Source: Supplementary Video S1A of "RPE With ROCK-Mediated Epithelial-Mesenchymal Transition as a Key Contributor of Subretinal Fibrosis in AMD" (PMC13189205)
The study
The authors ask which cells give rise to the scar-forming cells of subretinal fibrosis and test the role of the kinase ROCK, using laser-injured mouse eyes and cultured human retinal pigment epithelium (hRPE) cells.

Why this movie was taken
It belongs to a pair of time-lapse recordings of cultured hRPE cells, one with the growth factor TGF-β2 and one in which the ROCK inhibitor Ripasudil is added later. This one is labelled TGF-β2 only (10 ng/mL). It is a single panel of greyscale transmitted-light images, with no fluorescent marker. Filming began 24 h after seeding; images were taken every 30 min for two days. The red clock reads 20:30 in the first frame and 20:00 in the last, so it may show time of day; whether TGF-β2 was added exactly at the start is not stated. No scale bar.

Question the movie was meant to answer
What do the shape and arrangement of hRPE cells look like over time in TGF-β2?

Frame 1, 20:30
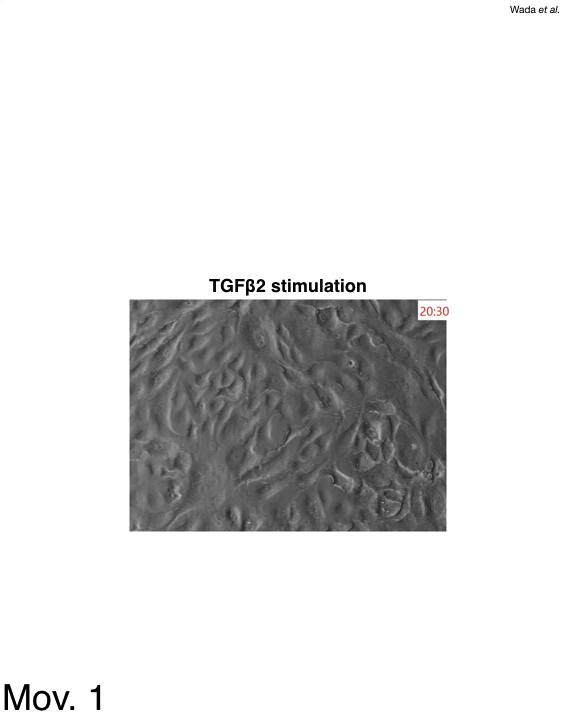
Retinal pigment epithelium (RPE) normally forms a single sheet of tightly joined, polygonal cells behind the photoreceptors, where it seals the outer blood-retina barrier, exchanges nutrients and clears shed outer segments. Belts of actin and junctional cadherins hold that shape. In other work, TGF-β2 acts through SMAD2/3 and through RhoA and ROCK. ROCK phosphorylates myosin light chain and its phosphatase, raising contractility and stress-fibre assembly, and a ROCK inhibitor blocks TGF-β-induced collagen in human RPE cells (PMC12501381). This recording asks how shape and arrangement evolve under TGF-β2.

The human RPE cells here cover nearly all the substrate without forming a uniform cobblestone. Slender cells lie side by side in a loose stream at one corner, broad flat cells spread between them, and one patch holds irregular cells with sharply raised edges, perhaps ruffling or partly retracted margins. This is a late state, not a baseline: the same image in the companion recording follows 20:00 on a clock that runs on to 48:00, so it lies 20.5 h into filming, about 44 h after seeding. That recording is labelled as Ripasudil treatment after TGF-β2, so up to half an hour of ROCK inhibition cannot be excluded. Contrast comes from cell thickness and refraction, so junctions, stress fibres and SMAD activity cannot be seen, and crowding could produce slender cells as well as TGF-β2.

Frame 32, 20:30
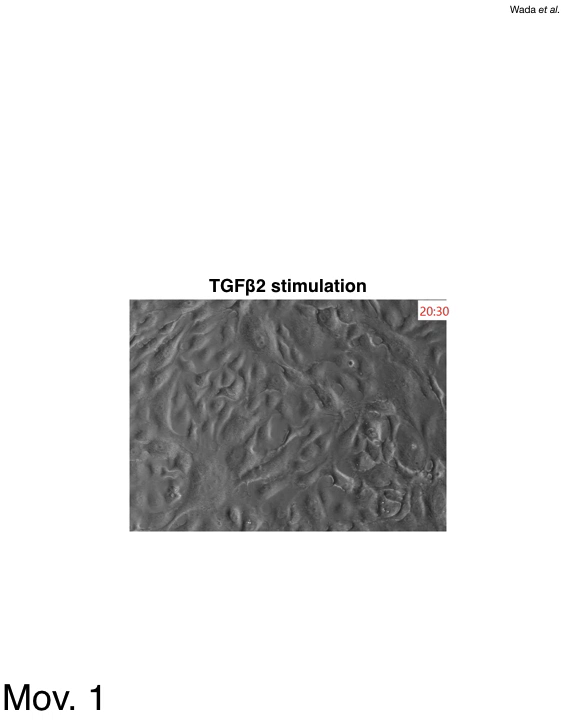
The RPE cells show no change here: the slender cells, the broad flat cells and the patch with raised edges keep the same outlines and neighbours. The clock still reads 20:30 and this is one exposure held on screen, so no biological time has passed. The stillness therefore says nothing about whether the sheet is stable, whether the raised margins are ruffling, or whether the cells are responding to TGF-β2. In cultured cells generally, membrane ruffles turn over within minutes, so exposures 30 minutes apart can show how far edges and cell bodies have shifted, but not each ruffling cycle.

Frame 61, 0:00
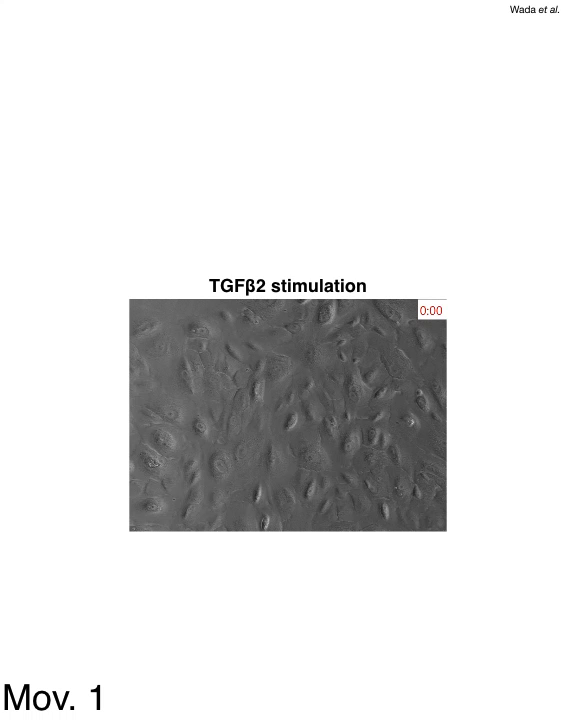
The RPE cells here are broad and thinly spread. Cell centres rise as separate ovals, many with a visible nucleus and nucleoli, above flat cytoplasm whose faint margins meet in places. A few narrow cells are scattered among them, but the tight streams and the patch of sharply raised edges are absent. Well-spread cells that have not yet piled or bundled are what I would expect about a day after seeding, when filming began.

I would not read this as the sheet relaxing. The whole field changes at once because the record jumps back from the 20:30 still to the start of filming, so no process is seen happening. The clock counts elapsed hours, which makes 0:00 the earliest state shown and the proper baseline. Whether TGF-β2 drives cells from this spread state toward a crowded, elongated one must be judged from here.

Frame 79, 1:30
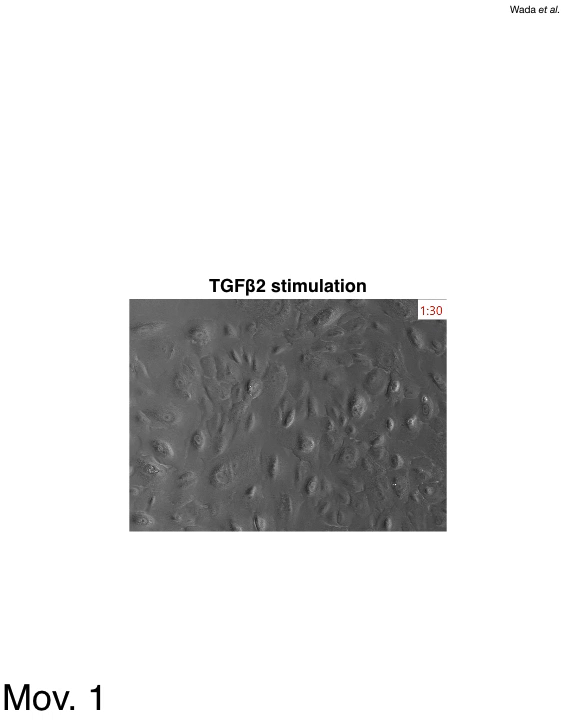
The RPE cells are actively crawling and reshaping, but they have not moved toward one shared shape. Many can be followed: several on one flank creep in the same direction, while others stay nearly in place. These unequal shifts mean that stage drift alone cannot explain the motion. Around one stationary cell, narrow ridges gather into a loose fan, probably slender neighbours or folded cytoplasm. A broad cell near the centre draws into a taller, more compact body. Another narrows and then widens again, so brief elongation is not yet a fibroblast-like change. Actin protrusion and myosin-driven retraction probably power this remodelling. TGF-β2 acting through ROCK could strengthen it, but ordinary RPE motility would look similar without a control.

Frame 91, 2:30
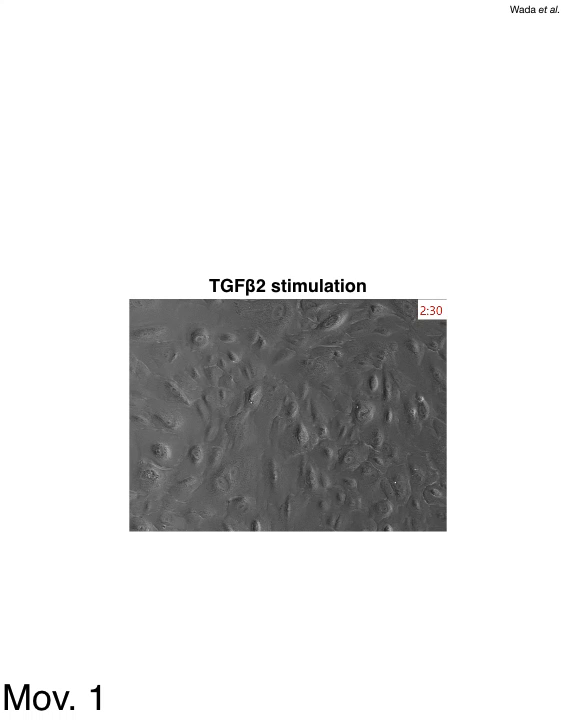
The RPE cells keep crawling and changing shape, but they show little sign yet of committing to one form. The fan of narrow ridges loosens as its parts drift apart, so these slender cells or folds were not held in a stable bundle. The cell beneath it stays nearly in place while its body becomes longer and narrower. The central cell that had drawn into a compact body is stretched into a teardrop by 2:00 and keeps that shape at 2:30, while another raised cell flattens and spreads. Sharp edges elsewhere come and go within half an hour, probably ruffles or retracting margins.

Opposite changes in nearby cells suggest that each is balancing actin-driven spreading against myosin contraction locally. If TGF-β2 is raising ROCK activity, its effect on shape is still uneven: two elongations persist across consecutive exposures, but too briefly to show a myofibroblast-like transition rather than normal migration.

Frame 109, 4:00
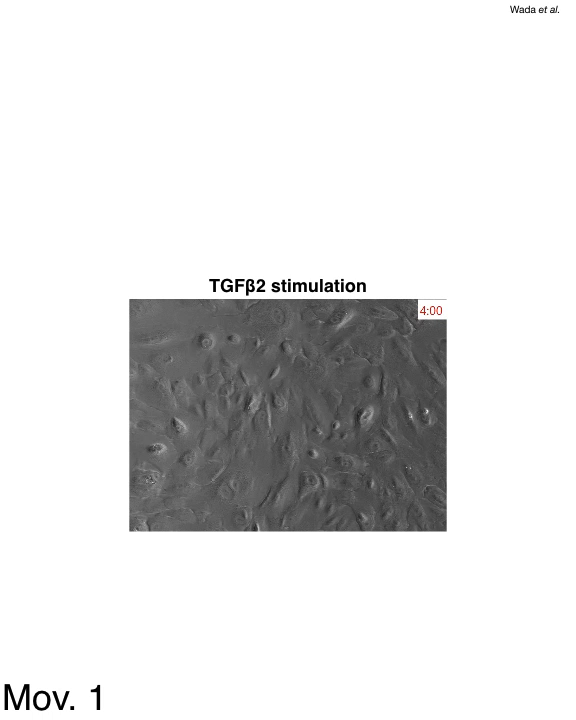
The RPE cells keep switching between spread and contracted states, and elongation still is not one-way. The central teardrop cell flattens by 3:00 and blends into the sheet by 4:00, so its elongated shape was transient. Near it, a slender ridge stands out at 3:00 and 3:30, then shortens, while a new oblique streak of narrow processes or cell edges appears lower in the centre.

Meanwhile, two cells on one flank and a broad cell on the other draw in over successive exposures, ending as taller, narrower bodies. Myosin probably pulls in their cytoplasm as adhesions release, and TGF-β2 could favour this through ROCK. Contraction during ordinary migration would look the same; early mitotic rounding is possible, but I see no clear sphere or division. Wavy margins, most extensive at 3:30 and reduced by 4:00, suggest that lamellipodia are still advancing and retracting. Nearby broad cells hold their places, so the response remains local, without a field-wide myofibroblast-like alignment.

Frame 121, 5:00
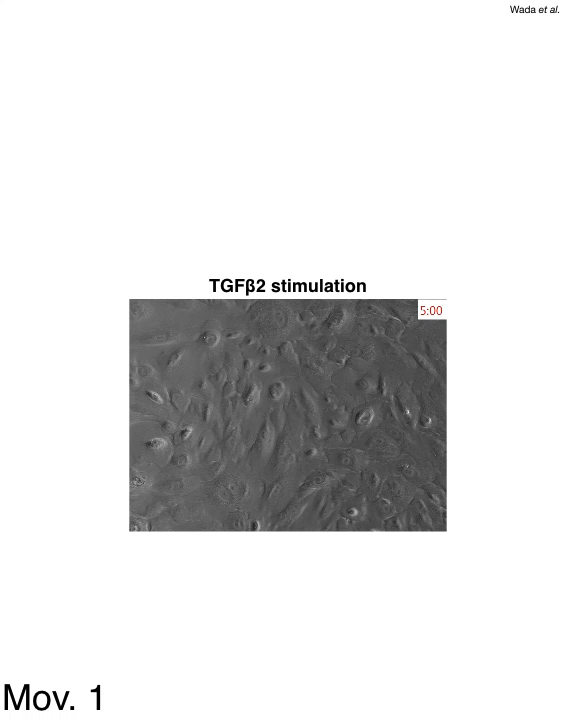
The RPE cells are now elongating in small groups, the first hint of local alignment. Below the compact cells at the centre, the narrow ridges of 4:00 give way to broader, spindle-like bodies lying roughly parallel by 5:00. Lower down, a rounded-looking cell stretches obliquely beside similarly angled processes. Contact guidance between crowded neighbours, together with myosin tension, could produce this. TGF-β2 could reinforce it through ROCK, but two exposures cannot show that it lasts, and broad flat cells remain between the groups.

Other cells contract. One on the flank thickens from the flat sheet into a narrow spindle by 5:00, while another low in the field rounds up from 4:30. A small cell near the upper edge is round and refractile at 4:30, but by 5:00 only low, narrow bodies lie there. Mitosis followed by respreading is possible, but no division is resolved, and brief contraction fits too. The large oval cell on the opposite flank keeps its place, so remodelling is still uneven.

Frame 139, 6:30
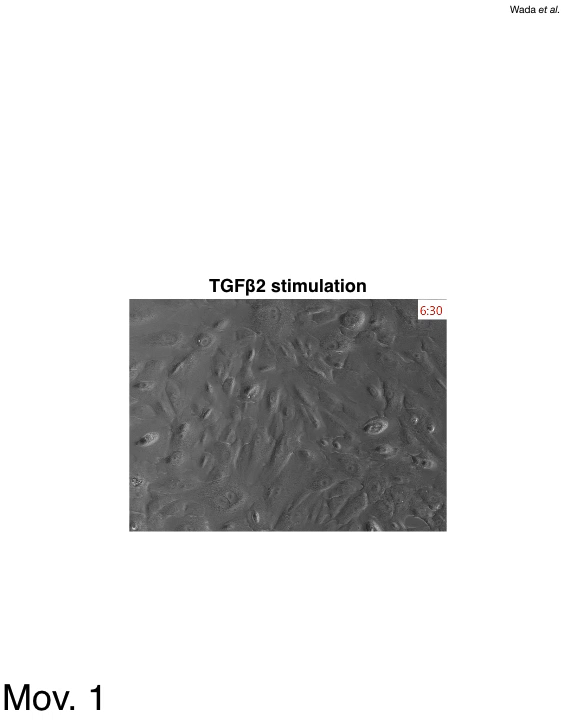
The elongated groups at the centre last, so the local alignment first seen at 5:00 was more than a brief stretch. The RPE cells below the two compact central cells stay spindle-like at each exposure through 6:30. From 5:30 similar narrow cells or processes extend obliquely beside them, making a loose fan. The compact cells above also become narrower. Neighbours probably guide one another's polarity while actomyosin tension holds the long axis. TGF-β2 acting through ROCK could stabilise this, but crowding alone might too.

The response is still uneven. The cell that had rounded low in the field is no longer distinct by 5:30, and slender bodies occupy that area; respreading or division could explain this. On one flank, a refractile oval cell migrates steadily and ends larger and more sharply outlined, while a cell near the upper edge becomes a raised oval. Broad, flat cells with visible nuclei persist beside the fan, so the sheet has not converted as a whole.

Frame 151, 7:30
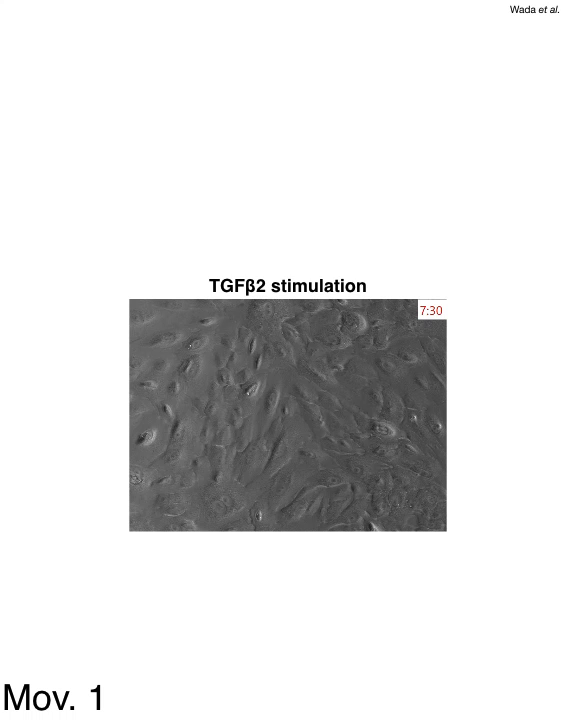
The RPE cells keep their local alignment while individual cells go on contracting and flattening within it. The fan below the compact central cells survives both exposures. One of its narrow ridges becomes longer and sharper by 7:30, and several cells above it are now slim, parallel spindles. Persistence over about two and a half hours suggests that neighbours and sustained actomyosin tension hold the shared axis. TGF-β2 acting through ROCK may contribute, but crowding still fits.

Rounding up, by contrast, is reversible. The refractile oval cell on one flank, which had become larger and sharper by 6:30, loses height step by step and spreads into the sheet, and the raised oval near the upper edge also flattens. On the opposite flank, another oval cell becomes narrower and steeper. Low in the field, the oblique processes come to lie beneath a long, arched margin by 7:30, probably a broad lamella advancing or folding over them. Broad cells persist nearby, so conversion remains partial.

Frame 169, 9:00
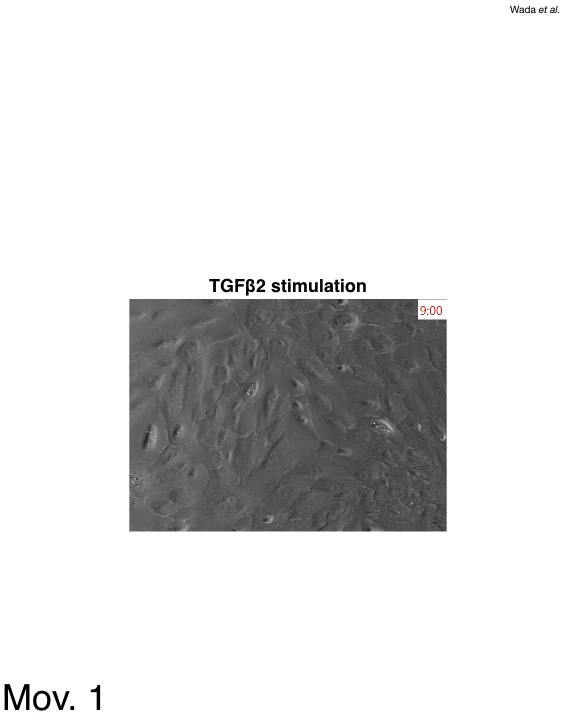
The elongated group at the centre outlasts most of the other shape changes, and parallel long cells now also extend toward one flank. The RPE cells of the fan keep their oblique axis, although its sharpest ridge softens after 8:00. By 8:30-9:00, long narrow bodies lie beside the fan where separate ovals had been. Neighbour guidance and actomyosin tension probably spread this axis; TGF-β2 may help, but crowding could do the same.

On that flank, the raised oval cell turns and draws out step by step into a narrow spindle. The oval cell on the opposite flank, flattened by 7:30, becomes steep, narrow and refractile again, so its spreading was no more permanent than its earlier contraction. Several small compact bodies gather beside the fan's upper end; migration fits, and no division is resolved. Low in the field, the arched margin and the ridges beneath it fade by 8:30, which favours a passing lamella or folds over a lasting bundle. Broad flat cells remain throughout.

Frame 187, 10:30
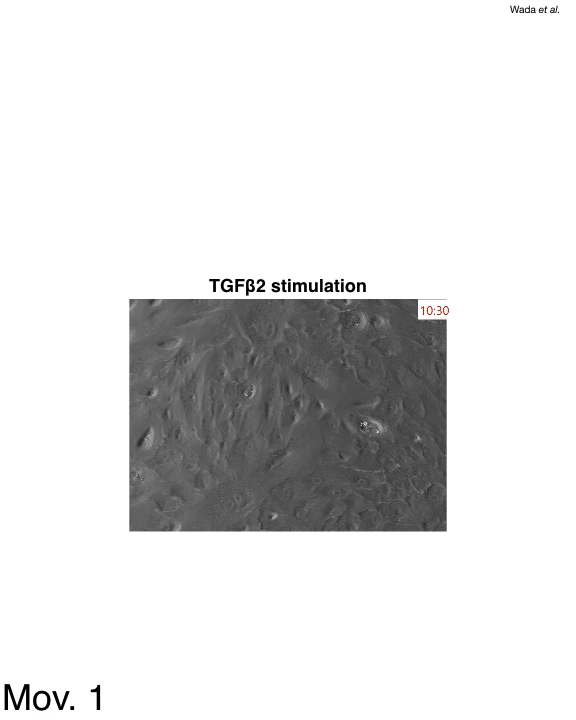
The RPE cells keep a shared axis above the fan while the fan's lower part comes apart, so alignment shifts location instead of simply spreading. Its long oblique ridges shorten by 9:30, and broad flat cytoplasm occupies much of that area by 10:30, leaving one short oblique body. Slim, nearly parallel cells persist above it. This weakens my idea of a lasting fan: the group's order outlives its individual members, probably because neighbours guide each other while adhesions and actomyosin tension turn over.

The compact bodies beside the fan become rounder and more refractile at 9:30, then narrower by 10:00, with three separated by 10:30. Contraction and respreading fit; division is possible but unresolved. A second raised body also appears beside the oval cell near the upper edge, perhaps a contracting neighbour. The refractile cells on both flanks remain tall, so some contracted states last hours. TGF-β2 through ROCK could favour that, but the sheet is still mixed.

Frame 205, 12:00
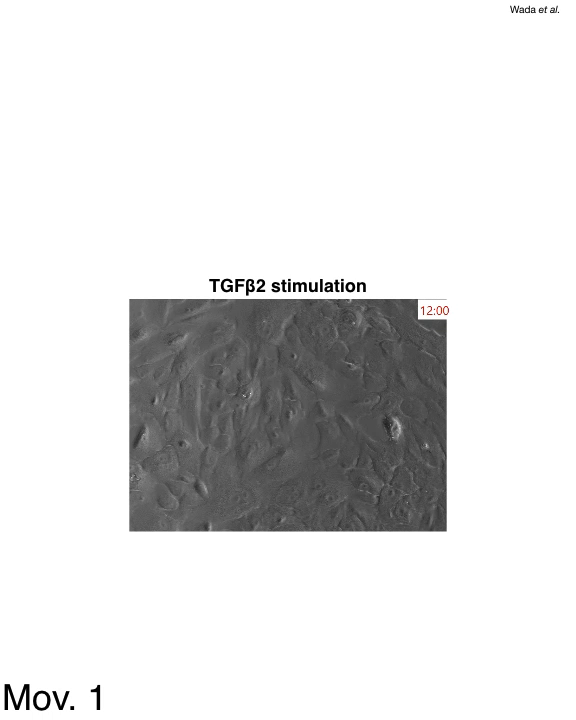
The RPE cells shift back toward spreading over much of the field, while alignment survives beside the central refractile cell. The compact bodies near the fan separate, and by 12:00 they are low and soft-edged. The two raised cells near the upper edge also flatten, one showing its nucleus in broad cytoplasm. Spreading without a visible division favours reversible contraction for these cells, probably as adhesions re-form and local myosin tension eases.

The slim parallel cells stand out most at 11:00, then several broaden and blur, but a long, straight ridge lasts to 12:00. On one flank the granular, refractile cell moves outward and swings its long axis steeply between 11:00 and 11:30, so a tall cell can still repolarise. The spindle opposite stays narrow. Low on the granular cell's side, ruffle-like folds at 11:30 give way to broad cells with sharp, irregular borders, consistent with lamellipodia advancing. TGF-β2 may favour elongation through ROCK, but no one-way myofibroblast-like conversion is evident.

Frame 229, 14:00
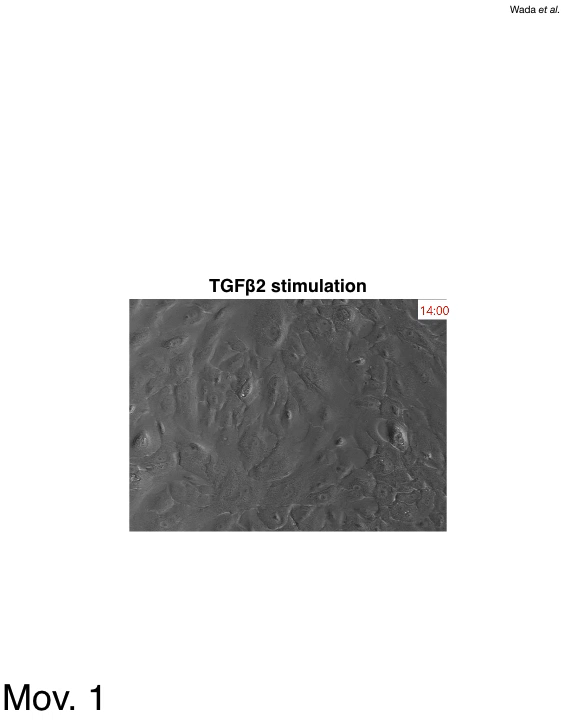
One RPE cell probably divides here, the clearest sign so far that proliferation adds to the crowding. A tall oval cell low on the spindle's flank at 12:00 is replaced by two small, touching round bodies at 12:30, and neither stands out at 13:00. Mitotic rounding, cytokinesis and rapid respreading fit that order, although no chromosomes are resolved and two neighbours contracting briefly remains possible. Some earlier rounding could therefore also have been mitotic.

Elsewhere, spreading continues. The long-lived spindle on that flank broadens into an oval cell ringed by thin cytoplasm, so even hours of contraction can reverse. Below the central group, a flat cell with a visible nucleus settles against a sharp oblique border that lasts from 13:00 to 14:00, probably a lamella meeting its neighbour. The straight ridge fades, yet slim cells persist around the central granular cell, itself now more clearly elongated. TGF-β2 may sustain this local tension through ROCK, but the sheet stays mixed.

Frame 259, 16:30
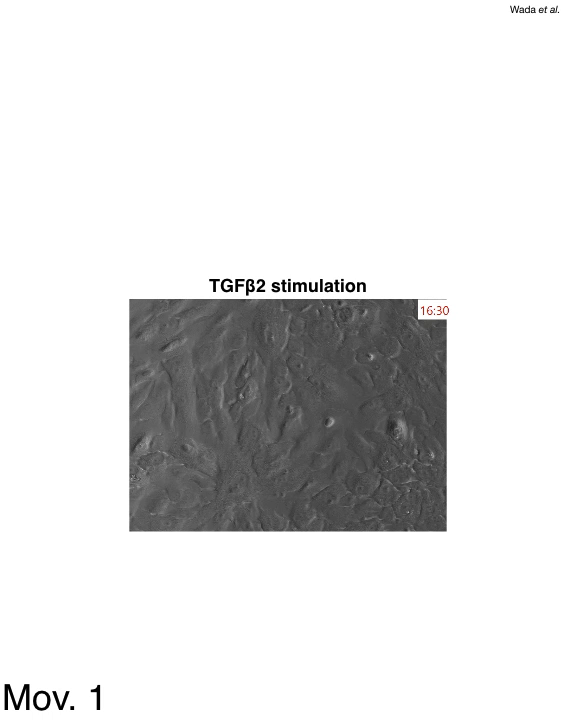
The RPE cells extend their shared axis beyond the central group. Toward the spindle's flank, slim bodies sharpen from 15:00 and become long, roughly parallel ridges by 16:30, and narrow cells in the upper corner on that side also stand out. Local alignment there is now clearly higher than at the start (about 0.60 against 0.45 on a 0-to-1 scale), while other parts of the field have not gained it. Neighbour guidance and actomyosin tension probably build this order; TGF-β2 through ROCK could favour it.

The central granular cell broadens by 15:30, then narrows again among these ridges, so it does not stay elongated. Between it and the refractile cell on the far flank, a short spindle appears at 15:00, persists through 16:00 and becomes a bright, round body by 16:30. Mitotic rounding fits, as does detachment or brief contraction. Nearer the upper edge, a small raised cell that still holds thin processes at 14:00-15:30 loses them and becomes a compact refractile body by 16:00-16:30, a slower shrinkage that suggests a dying or detaching cell. The sharp oblique border below the centre fades, as expected of a moving lamella. Flat cells there and sharp-edged, irregular cells near the granular cell's flank remain, so conversion is still regional.

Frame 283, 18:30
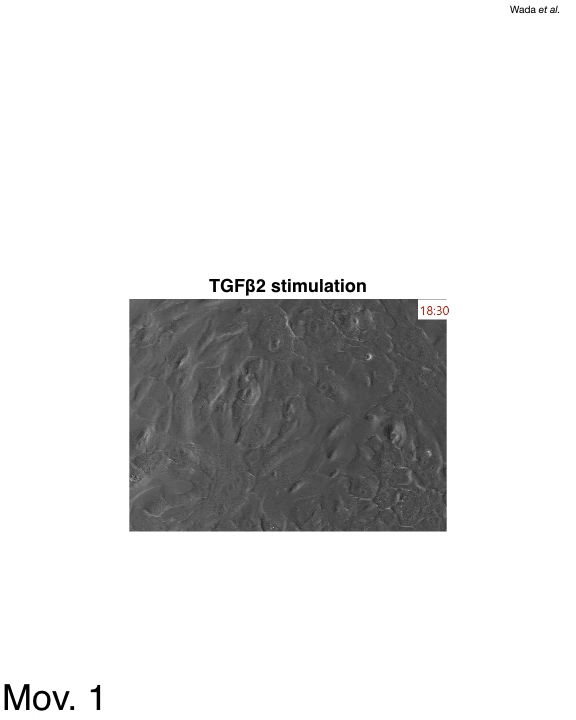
The RPE cells hold their shared axis for another two hours, and it now curves around the central granular cell. Long narrow bodies run obliquely through the upper corner on the spindle's flank, steeply past the centre and obliquely again below it, like a loose whorl. Crowded, elongated cells in culture often align this way by steering along their neighbours. TGF-β2 could stiffen that order through ROCK-driven tension, but this movie cannot test it.

The round body of 16:30 is gone by 17:00, when two short, roughly parallel bodies already stand at and beside its place; they lengthen by 18:30. Quick rounding and respreading favour mitosis over death, but a neighbour lay beside the cell before it rounded, so the two bodies need not be daughters. By contrast, the small body near the upper edge that had lost its processes stays round and refractile throughout. A cell that shrinks and never respreads is more likely dying or detaching than dividing.

Low on the spindle's flank, a raised cell flattens after 17:30 as the borders around it fade. A broad flat cell beside the whorl keeps a sharpening margin, so spread and elongated states still coexist.

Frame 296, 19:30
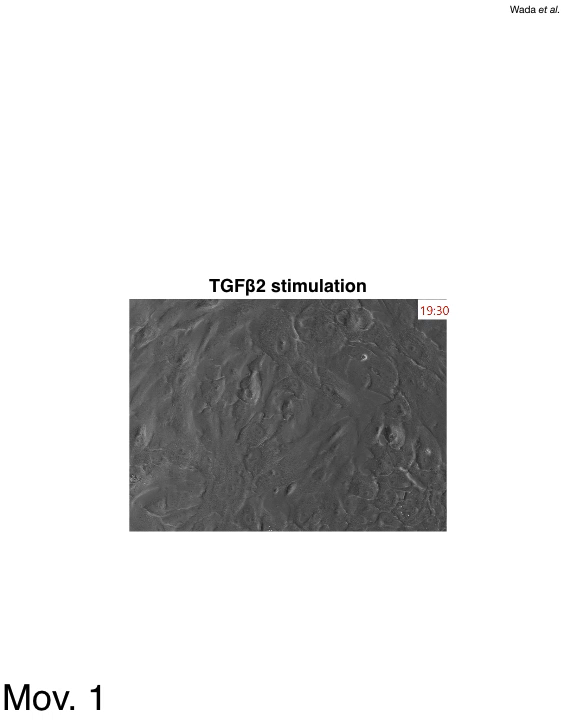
The RPE cells carry their elongation across from the central whorl toward the far flank. The two short bodies near the place of the 16:30 rounding draw out by 19:00 and become slender, nearly parallel oblique spindles by 19:30. Cells that lengthen like this are alive and re-adhering, which fits respreading after rounding, though I cannot prove they are daughters of that cell. Actin-driven extension along their neighbours, with myosin tension holding the axis, probably shapes them; TGF-β2 through ROCK could contribute.

The central granular cell narrows and steepens, while sharp, irregular margins multiply around it and its neighbour, probably ruffling or retracting lamellae. Toward the upper corner on the spindle's flank, the long ridges soften in relief but keep their shared axis, so the cells there are flattening a little without losing their order. Near the far flank, a broad cell gains a long curved border from 19:00, and the refractile cell below it stays tall beside a sharp rim. Spread cells thus still border the spindles. The small refractile body remains compact, which continues to fit a dying cell or fragment.

